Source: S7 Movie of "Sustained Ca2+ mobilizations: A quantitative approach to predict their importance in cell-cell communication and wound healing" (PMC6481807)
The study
The authors film calcium in a human corneal limbal epithelial cell line and in mouse corneas kept in organ culture, after wounding or after adding nucleotides, and analyse the signals with MATLAB scripts.

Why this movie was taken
To extend the cell-culture imaging to intact tissue. It shows the epithelium of a cornea from a C57BL/6J mouse, ex vivo, loaded with Fluo-3AM (green, brighter when calcium rises) and CellMask Deep Red (red, plasma membrane, used to tell which cell layer is imaged). The text refers to basal cells. Single panel, Zeiss 880 confocal with AIRYScan FAST module, 20x. Treatment is unsure: the main text says ATP was added, with the images shown starting about 10 min later; the caption says scratch-wounded. Images were taken every 10 s; the file has 25 frames, so about 4 min if each frame is one time point. No clock is printed. Scale bar 16.5 µm.

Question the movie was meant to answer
What does calcium do over time in individual epithelial cells of the cornea after stimulation, and in which cells?

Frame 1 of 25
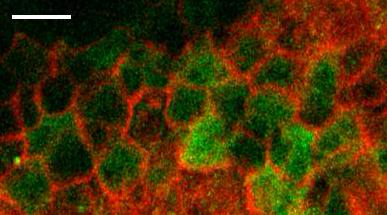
The corneal epithelium is a stratified barrier whose basal cells sit on the basement membrane, divide, and supply the layers above. CellMask outlines closely packed polygonal cells roughly 10–13 µm across, which fits the basal level or the wing cells just above it. The hazier membrane patches and the dark zone along one edge suggest that the optical plane crosses the curved tissue obliquely, although a wound margin can't be excluded.

In other work on corneal epithelium, injured cells release ATP, which acts on P2Y receptors to release calcium from internal stores and on P2X channels to let calcium in. In mouse corneal epithelial cultures, a P2Y blocker or emptied stores stopped a wound wave from spreading (PMC1563477). How cells pass it on is less settled: after laser damage to single cells, neither a gap-junction blocker nor ATP breakdown shortened the wave (PMC11023258). The movie asks which cells signal, and whether neighbours do so together, after either ATP or a scratch; the sources disagree on which.

The tissue is already heterogeneous. A few cells have strong Fluo-3 signal while cells directly touching them stay dim, so calcium is probably not equalised across neighbours. Fluo-3 is not ratiometric, however, so uneven dye loading or sectioning through dimmer nuclei could produce the same pattern. One frame can't separate a calcium rise from a steadily bright cell; only change within a cell over time will.

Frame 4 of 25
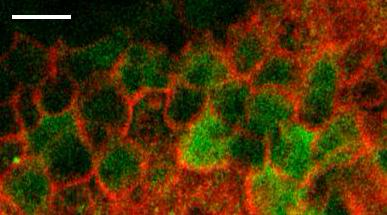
One epithelial cell is clearing calcium as the movie opens. The cell touching the upper left of the bright triangular cell loses about a third of its Fluo-3 signal within 30 s, most of it in the first 20 s, while CellMask inside and around it stays nearly constant. A shift of focus should have changed both dyes, so the likelier reading is the tail of a calcium rise that began before filming, with SERCA pumping calcium back into the ER and PMCA pumping it out. The cell directly above it fades too, by about a tenth, so the two may be recovering from the same event; without earlier frames that can't be tested.

The cell touching the upper right of the triangular cell does not change, and the triangular cell itself holds steady. These neighbours are therefore regulating calcium independently despite their contact.

No wave crosses the sheet. The brightest cells keep their high Fluo-3 signal and most dim cells touching them stay dim. A triggered IP3 spike typically rises and decays over seconds to tens of seconds, so their unchanging brightness fits sustained calcium, or simply heavier dye loading, better than a fresh spike.

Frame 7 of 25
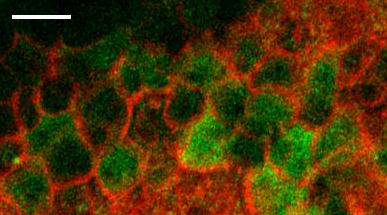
A single epithelial cell fires a small calcium transient. The rounded cell to the lower left of the triangular cell brightens by about a fifth within one 10 s interval, at frame 7, after sitting at a steady level since the start. Its whole cell body lights up, its CellMask outline does not change, and the cells around it do not follow. That combination points to a confined ER release or channel opening, with focal movement an unlikely cause.

A weaker change appears just above the dark cell that lies left of the triangular cell. Two touching profiles there, either two cells or two lobes of one, both gain about a fifth to a quarter in Fluo-3 signal by frame 6 and ease back slightly at frame 7. CellMask there is steady too, but the change is only a few times the frame-to-frame noise. If they are separate cells, this would be a hint of neighbours signalling together.

The cell at the triangular cell's upper left has not recovered its signal, as expected if its calcium has been cleared. No wave spreads, and the triangular cell and other bright cells remain high beside dim ones.

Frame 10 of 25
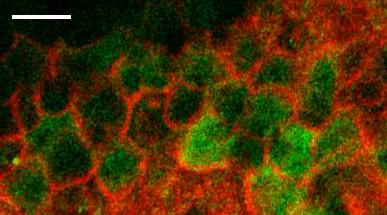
The rounded cell has already cleared its transient. Its Fluo-3 signal is still high at frame 8 and falls most of the way back by frame 9, leaving it only slightly above its starting level. A rise within 10 s and a fall about 20 s later fit a brief release or entry followed by pumping, and its steady CellMask rim argues against a focal artefact.

The two touching profiles above the dark cell rise a second time, together, at frame 9, then drop together by frame 10. Such paired, two-humped changes could be a weak oscillation shared by neighbours, or by two lobes of one cell; the signal is too small to be sure.

None of this travels across the sheet. The triangular cell and the bright cells to its right keep a strong Fluo-3 signal while the dim cells touching them stay dim, and the upper-left neighbour remains at its cleared level. With no sequential rise, neither gap-junction spread nor a travelling ATP signal is evident in this window. Weak coupling, or an earlier response that had already finished, could explain this.

The membrane-rich patch inside the dark cell left of the triangular cell persists. It is probably internalised CellMask or a membrane fold, and it carries no clear Fluo-3 signal of its own.

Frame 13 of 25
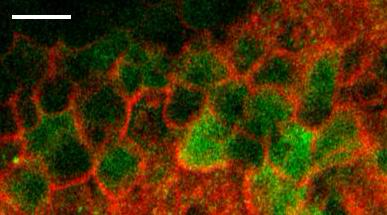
The epithelium is quiet, about two minutes into the movie if frames are 10 s apart: no cell shows a clear spike or oscillation over this half-minute. The triangular cell keeps a strong, flat Fluo-3 signal and its dim neighbours stay dim. If it is truly calcium-high, it is probably on a plateau, where entry (for example through store-operated or P2X channels) balances pumping. Heavier dye loading would look the same.

The brightest cell to its right behaves a little differently. Its Fluo-3 signal has crept up by about a fifth since the first frame while CellMask inside it has hardly changed. A slow net calcium gain could do this; so could a nucleus or overlapping cell gradually leaving the section.

The elongated cell to the upper right of that brightest cell stays dimmer at its lower end throughout. Free calcium should even out across a cell this size within seconds, so this lasting gradient more likely reflects the nucleus, uneven dye or an oblique section than a local calcium signal. Small dark cells beside it change outline without gaining Fluo-3 signal, which suggests slight tissue or focal movement rather than signalling.

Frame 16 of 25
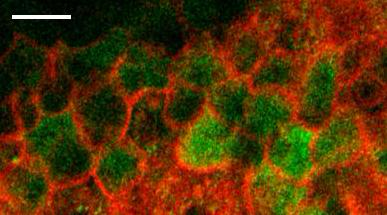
The epithelium still holds its cell-by-cell Fluo-3 pattern, with no spike, oscillation or spreading wave over about another 30 s. The triangular cell and the brightest cell to its right stay high beside persistently dim neighbours. A brief response in one cell could fall between 10 s samples, but a slow wave crossing several cells should have been caught.

The section through the tissue begins to shift. From frame 14 CellMask rises across most of the field, by about a seventh in this interval, while mean Fluo-3 hardly moves, so the optical plane is entering a more membrane-rich level. In the cell at the lower left corner, the Fluo-3 area contracts toward one side as CellMask haze covers the rest, and the small cell near the upper margin becomes hazier in the same way. The dark lower part of the large left cell gains some Fluo-3 and CellMask together, which fits a nucleus or neighbouring body leaving the plane better than a calcium rise.

The cell right of the brightest one loses its crisp inner membrane loop, probably a fold or an overlapping neighbour's edge, while a small dark cell farther right gains a clearer ring. These changes fit focal drift or slight tissue relaxation better than calcium clearance or active migration.

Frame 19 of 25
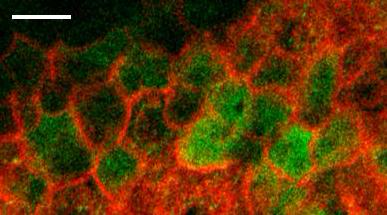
One epithelial cell now shows the strongest calcium rise of the movie so far, far larger than the rounded cell's at frame 7. The cell touching the upper right of the triangular cell stays dim through frame 18, then its Fluo-3 signal nearly doubles at frame 19, so the rise takes no more than about 10 s. It had been flat since the first frame, about three minutes. Uneven dye loading can't explain so fast a change. Focal drift can't readily do so either, because CellMask inside the cell does not jump and its neighbours' signals barely change.

The speed fits IP3-driven ER release, though calcium entry through P2X channels could look the same. Locally released ATP or a messenger passed through gap junctions may have triggered it; a spontaneous release is also possible. The triangular cell was bright long beforehand without a fresh rise, so contact with it alone does not explain the timing. A small dark spot inside the responder, present before the rise and only 2–3 µm across, stays unfilled; it is probably a vacuole or other dye-excluding structure.

No neighbour has joined yet. The next frames should show whether the rise decays, repeats or spreads.

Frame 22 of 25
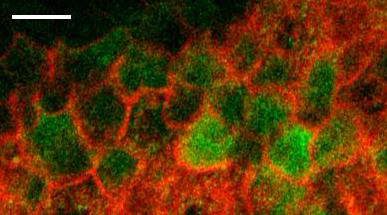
The responding cell is now clearing its calcium. Its Fluo-3 signal is highest at frame 19, keeps well over half of its rise through frame 21, and by frame 22 is close to its earlier dim level. The rise took no more than 10 s and the decay about 30 s, most of the loss falling in the first and last 10 s. That shape suggests a brief ER release or channel opening that shut off, with SERCA and PMCA then pumping calcium away. The slower middle stretch may mean that release or entry continued for a while against the pumps. CellMask inside the cell barely changes over the fall, so focus is not the main cause.

The dark spot loses contrast as the signal around it fades, as expected for a structure that excludes the dye.

This cell was not the one that faded at the start: that was the triangular cell's upper-left neighbour, which stays dim now. The responder therefore shows one spike and no evidence of repeated firing.

No neighbour shows a comparable rise, so the transient stays in one cell. The triangular cell and the brightest cell remain high without a fresh spike, so they are either on a calcium plateau or more heavily loaded with dye.

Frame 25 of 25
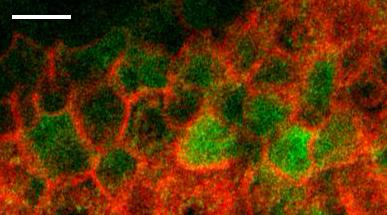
The epithelium ends the movie without further signalling. The cell that spiked at frame 19 stays dim, so its calcium has been cleared and not released again, and no neighbour follows with a clear delayed rise. Half a minute is too short to test for a repeat: in wounded corneal epithelial cultures the later activity recurs about every 5 min (PMC10778404).

The large cell at the left keeps stronger Fluo-3 signal along its upper left side, but its lower right part has filled in since frame 1 as CellMask rose there too. A nucleus or oblique section explains that better than a lasting calcium gradient. CellMask is now about a third brighter across the field than at the start, and membranes left of the triangular cell blur, so the plane has drifted.

Overall, about four minutes show one strong cell-restricted transient, one small one in the rounded cell, a weak paired rise, an early fade and no wave. In other work a wound wave returns to baseline within about five minutes and gives way to scattered activity in small groups of cells (PMC10778404). If stimulation came some 10 min earlier, this movie could be that later phase; receptor desensitisation or ATP breakdown could also leave only sporadic signals. Without a pre-stimulus baseline, none of these events can be tied to ATP or a scratch, and the steadily bright cells remain ambiguous.

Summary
The corneal epithelium is a layered barrier. In other work, ATP from damaged cells drives calcium release from internal stores through P2Y receptors and calcium entry through P2X channels; whether gap junctions help pass the signal on is disputed (PMC1563477, PMC11023258). Here, a mosaic of strongly fluorescent cells touching dim ones lasted from frame 1 (0 s) to frame 25 (240 s), and single cells signalled within it. The triangular cell's upper-left neighbour faded over frames 1–4, consistent with clearance. The rounded cell to the lower left brightened by about a fifth at frame 7 (60 s) and was nearly back by frame 9. Two touching profiles farther up rose weakly together over frames 5–9. The strongest event came last: the cell at the triangular cell's upper right nearly doubled its Fluo-3 signal between frames 18 and 19 (170–180 s), then returned close to its dim level by frame 22 (210 s). No wave followed.

From frame 14, focal drift through the curved tissue probably explains most other changes, including the rise in CellMask and the haze replacing Fluo-3 in lower cells.

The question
The movie answers it partly. Over about four minutes most cells showed no clear calcium event. One gave a strong brief transient (frames 18–22), one a small one (frames 6–9), two touching profiles a weak paired rise (frames 5–9), and one faded early (frames 1–4). They signalled at different times, with no sequential spread. The cells lie in a basal or wing layer, judged from size and packing, but one oblique plane without nuclear or layer markers can't say which; in wounded mouse eyes both layers signal while apical cells do not (PMC10778404). With no pre-stimulus frames, and the sources disagreeing on ATP or scratch, the movie can't show what caused the events or how cells first responded.

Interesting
1. The strong transient stayed in one cell despite contact with several neighbours, and the smaller one did too. Coupling may be weak, or the neighbours refractory. In cultures an ordered wound wave gives way within minutes to activity in small groups of cells (PMC10778404), so this may be that later phase. Confidence is high that each was isolated in this plane, low on why. Fast volume imaging with a gap-junction blocker, and separately apyrase or P2 antagonists, would test this.

2. Steadily bright cells sit beside dim ones. They could be on a calcium plateau, stressed, or more heavily loaded with dye; I can't choose. A ratiometric or genetically encoded sensor, a viability dye, and calcium removal followed by ionomycin calibration would separate these.

3. Two bright cells gain signal slowly (frames 1 to 25). In the large left cell, the dark lower right part fills as CellMask rises there, so a nucleus or overlapping cell leaving the plane is most likely. The brightest cell climbs by about a third, and about half of that comes before CellMask begins to rise, so a slow calcium gain is possible there. Confidence is moderate for the first, low for the second. Nuclear staining with repeated z-stacks would decide.

